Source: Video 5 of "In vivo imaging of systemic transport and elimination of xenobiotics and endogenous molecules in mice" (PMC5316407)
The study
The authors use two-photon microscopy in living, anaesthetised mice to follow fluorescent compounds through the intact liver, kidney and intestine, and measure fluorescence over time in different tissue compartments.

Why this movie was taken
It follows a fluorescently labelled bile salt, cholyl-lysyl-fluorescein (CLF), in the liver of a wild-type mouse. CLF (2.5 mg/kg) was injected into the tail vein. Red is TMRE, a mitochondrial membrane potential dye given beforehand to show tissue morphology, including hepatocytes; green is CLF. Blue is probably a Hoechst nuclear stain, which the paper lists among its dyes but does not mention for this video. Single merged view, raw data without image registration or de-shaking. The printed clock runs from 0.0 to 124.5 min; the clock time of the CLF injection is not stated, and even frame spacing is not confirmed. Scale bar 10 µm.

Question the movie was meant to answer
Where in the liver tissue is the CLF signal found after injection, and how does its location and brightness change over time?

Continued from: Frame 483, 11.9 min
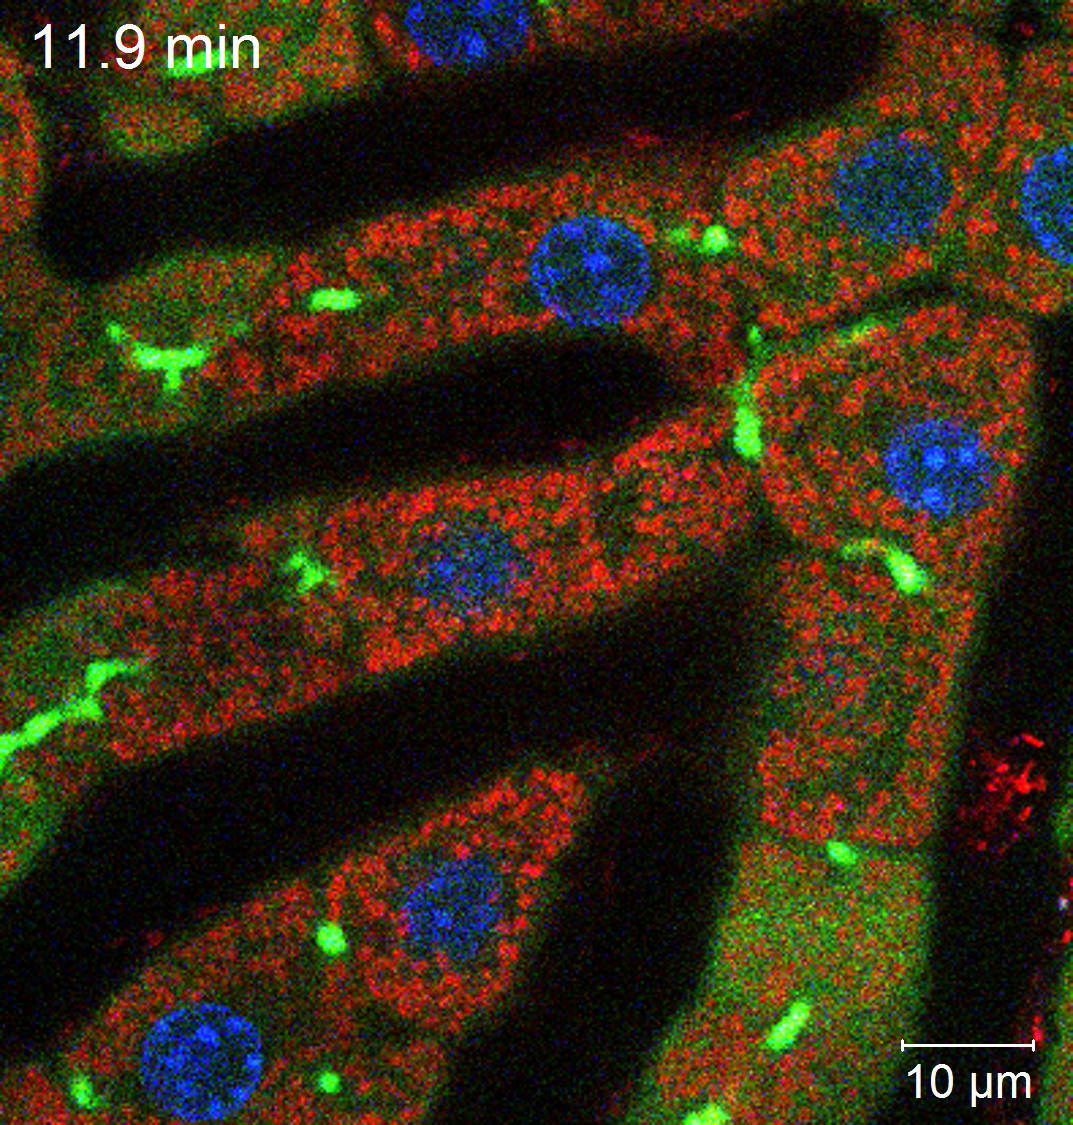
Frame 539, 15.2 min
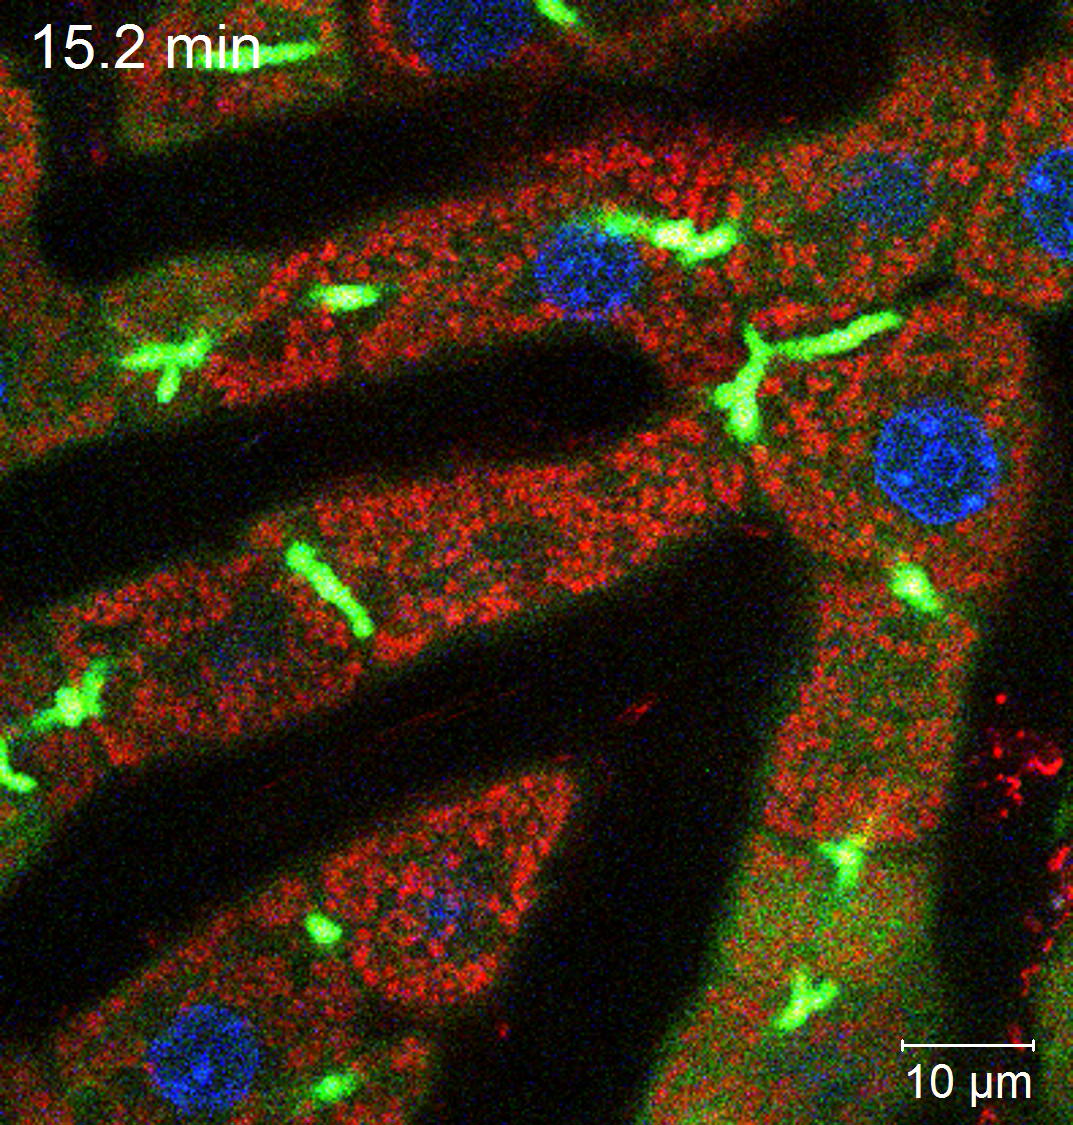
Hepatocytes continue to export CLF, and it remains concentrated in bile canaliculi that now read more clearly as one connected network. Beside the rounded hepatocyte, a weak segment along its upper border becomes a bright tube joined to the vertical canaliculus. In the middle plate, a lumen spans much of the contact between two cells. Part of this comes from the plane shifting: around 13.3 min nuclei shrink or vanish as tubes lengthen, and by 14.3 min this partly reverses. Real filling adds to it: with depth allowed for, the area of bright lumen grows by more than a third over these three minutes. Pale, saturated cores hide how concentrated the contents become.

Sinusoids stay dark beside full canaliculi, so the tight junctions still hold. The pale hepatocyte keeps all of its cytoplasmic CLF while other cells continue to lose theirs, so it is retaining dye although canaliculi beside it have filled. The TMRE-positive cluster has now stayed for about six minutes. After crawling about 10 µm along the sinusoid it lies near the far wall and changes shape, which favours an adherent leukocyte.

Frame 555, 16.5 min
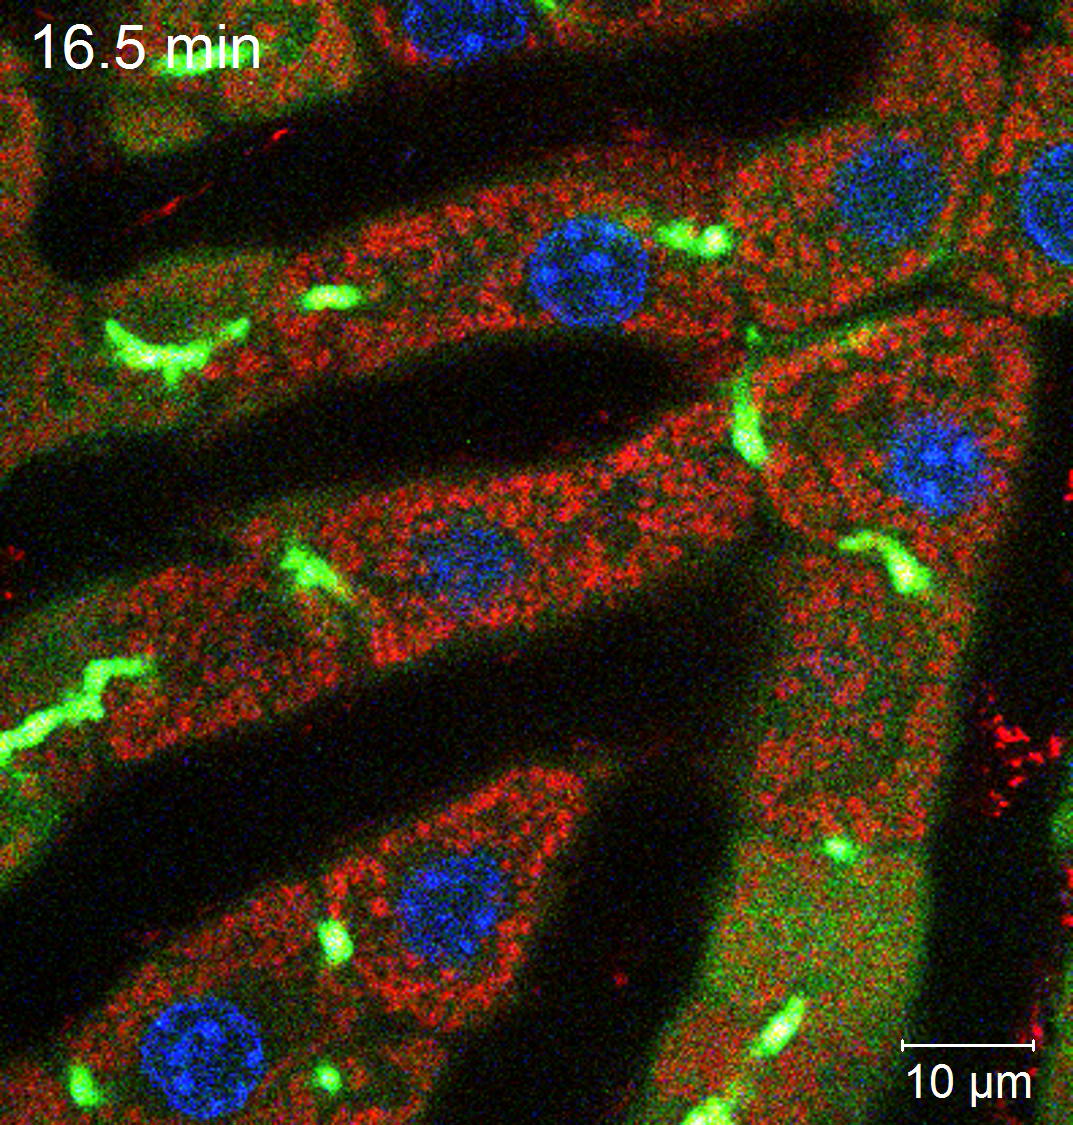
Hepatocytes keep CLF concentrated in their canaliculi, with no clear new step in secretion. The network looks rearranged mainly because the plane shifts abruptly between 15.7 and 15.8 min: the tube along the rounded hepatocyte's upper border fades just as nuclei elsewhere enlarge or appear, and it partly returns by 16.0–16.3 min before fading again. That is too patchy and reversible to read as bile draining or canaliculi contracting. The new depth does show more of the network, with a longer branched canaliculus in the left plate and a curved lumen hugging the underside of the rounded hepatocyte.

The pale hepatocyte still holds its full diffuse load, about twice that of most neighbours, although depth has changed. Its uptake probably outpaced its export, though why is unclear. The dark slit above the rounded hepatocyte now reads longer yet stays free of CLF, as do the sinusoids, so the canalicular seal shows no visible leak. Passing TMRE-positive streaks show continued flow, while the adherent cell remains.

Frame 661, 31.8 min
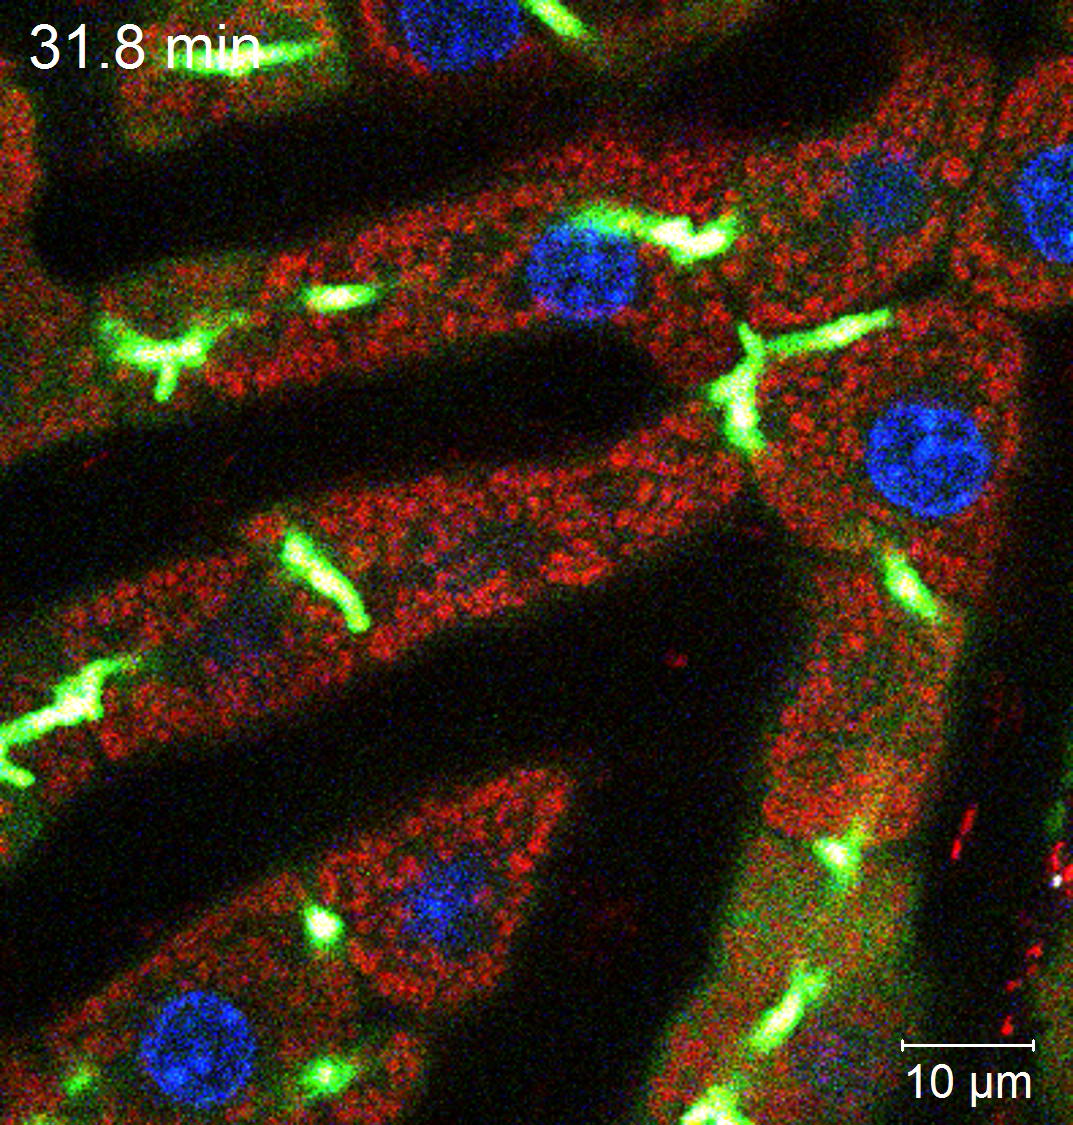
Hepatocytes keep clearing their CLF stores into bile, and the canaliculi gain load rather than visibly washing out. Cytoplasmic signal falls by about a fifth in most cells, including the rounded hepatocyte, while lumens brighten even where their outline hardly changes, such as the short canaliculus in the upper plate. With depth allowed for, the area of bright lumen grows by about a quarter. With the sinusoids dark throughout, the added dye probably comes from inside the cells, through continued apical export that outpaces its removal along the network here. Saturated cores prevent judging how much accumulates.

The longer, branched tubes owe part of their look to focal drift: some nuclei enlarge and others fade as the tube above the rounded hepatocyte and the one across the middle plate extend. The pale hepatocyte stays nearly fully loaded, losing only about a twentieth. The nucleus that comes into view at 31.8 min lies across a canaliculus from it, so it probably belongs to the next cell.

The TMRE-positive cluster shifts again at 19.2–20.2 min and is gone by 20.5 min, as expected of a leukocyte that crawls, pauses and leaves, not of a fixed Kupffer cell. Hepatocyte mitochondria remain TMRE-positive.

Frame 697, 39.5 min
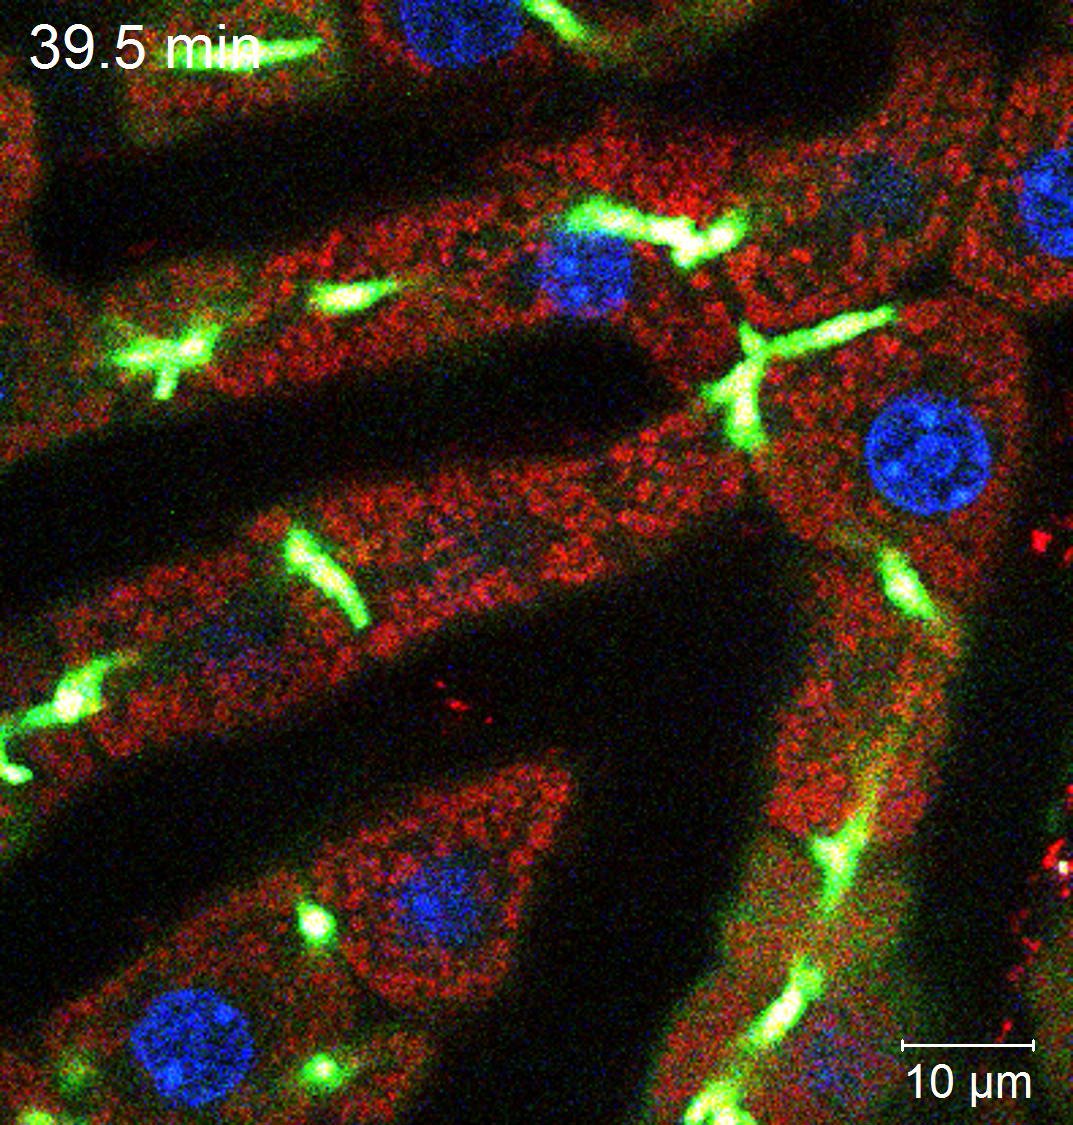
Hepatocytes continue to hold CLF mainly in the canaliculi, in a slow clearance phase with no new transport step visible. Lumens neither grow nor shrink once depth is allowed for, while cytoplasm loses roughly another tenth. Dye is therefore probably still being exported and leaving along the canaliculi at about the same rate, although saturated cores would hide modest changes.

The pale hepatocyte now begins to empty measurably, losing about a twentieth between 31.8 and 39.5 min, when the plane is at nearly the same depth. Its signal barely changes when the plane shifts between 31.8 and 32.8 min and a nucleus near its lower end disappears, so depth has little effect on it. The tube above the rounded hepatocyte fades and returns with that shift, and the lumen at the pale cell's upper end lengthens only as the plane moves again after 38.0 min, so neither shows bile moving or canaliculi contracting.

Sinusoids show no detectable CLF return, and transient TMRE-positive bodies indicate continuing flow. Hepatocyte mitochondria remain TMRE-positive.

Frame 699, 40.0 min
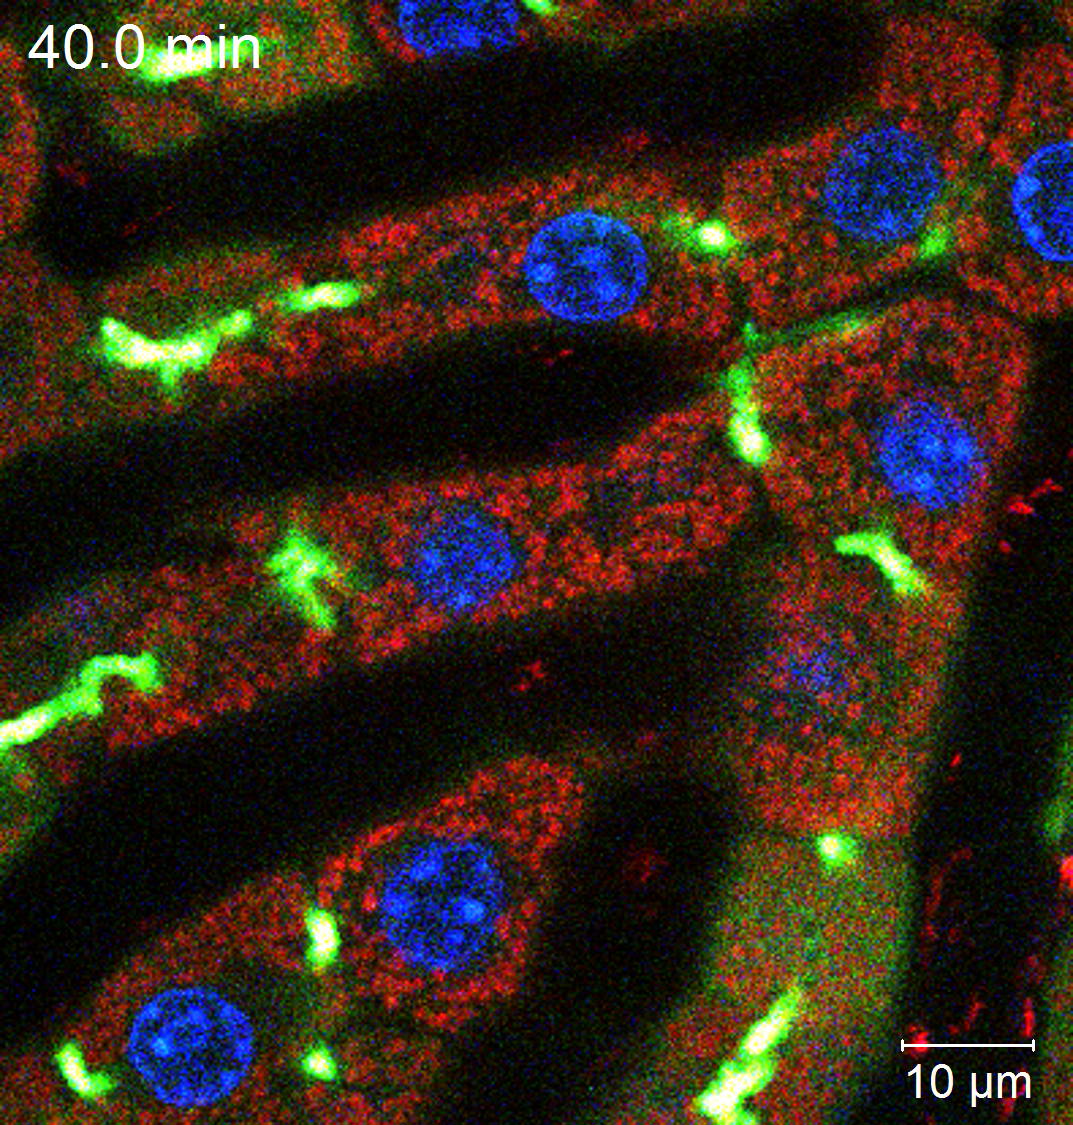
Hepatocytes show no new transport step in this half minute: CLF stays concentrated in the canaliculi while the plane moves to another depth of the same plates. Nuclei come into view or enlarge in the middle, upper and lower plates, the rounded hepatocyte's nucleus shrinks, and the canaliculi change shape at the same moment. The long lumen beside the upper-plate nucleus is reduced to a spot and the tube above the rounded hepatocyte fades, yet other lumens lengthen or branch. Bile draining or canaliculi contracting would not explain the simultaneous change in nuclei.

The pale hepatocyte still carries much more diffuse CLF than its neighbours, and its signal does not rise as the nearby nucleus leaves the plane. Its slow emptying therefore stands, and its export probably lags behind what it took up. The slit above the rounded hepatocyte reappears without clear CLF, and the sinusoids stay dark, so there is still no visible leak from bile to blood.

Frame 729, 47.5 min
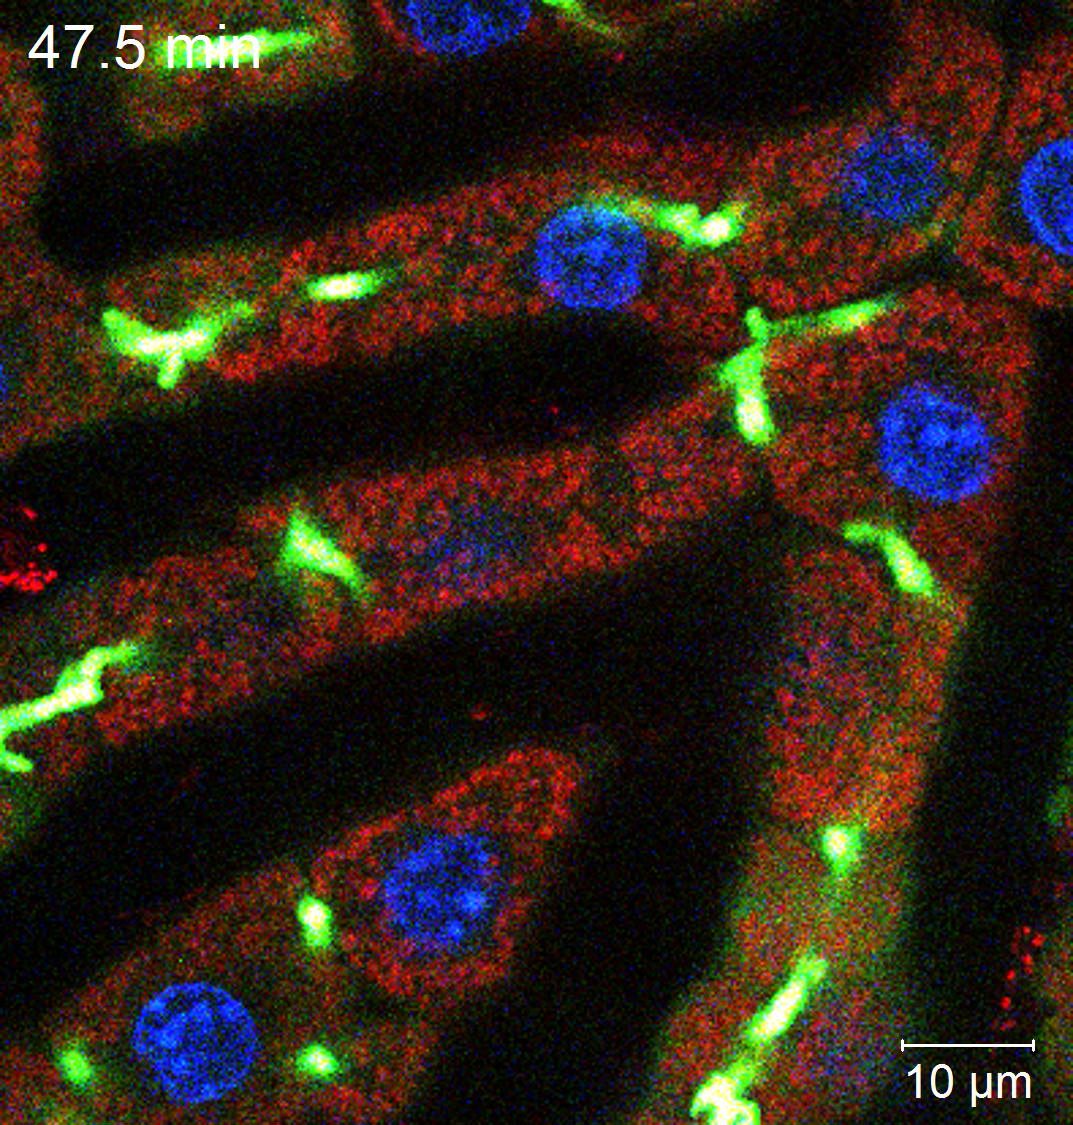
Hepatocytes are in a holding phase, with CLF concentrated in the canaliculi and no new transport step visible. The plane drifts, mostly one way to 43.5 min and then back, lying near its 40.0 min depth again around 45.0 min, as the nuclei show. Allowing for depth, the bright lumens do not change over these minutes, although saturated cores could hide some loss. Cytoplasm, including the pale hepatocyte's, still falls by about a twentieth, so export and removal along the canaliculi are probably close to balance.

The drift also shows connection: two separate lumens in the lower plate join into one channel at 43.5 min, then part again, so they are probably sections of a single canaliculus. The tube above the rounded hepatocyte fades and returns with the same depth change.

Sinusoids stay free of visible CLF. From about 43.5 min, a granular TMRE-positive body lingers in the left sinusoid, probably a leukocyte pausing there. Hepatocyte mitochondria remain TMRE-positive.

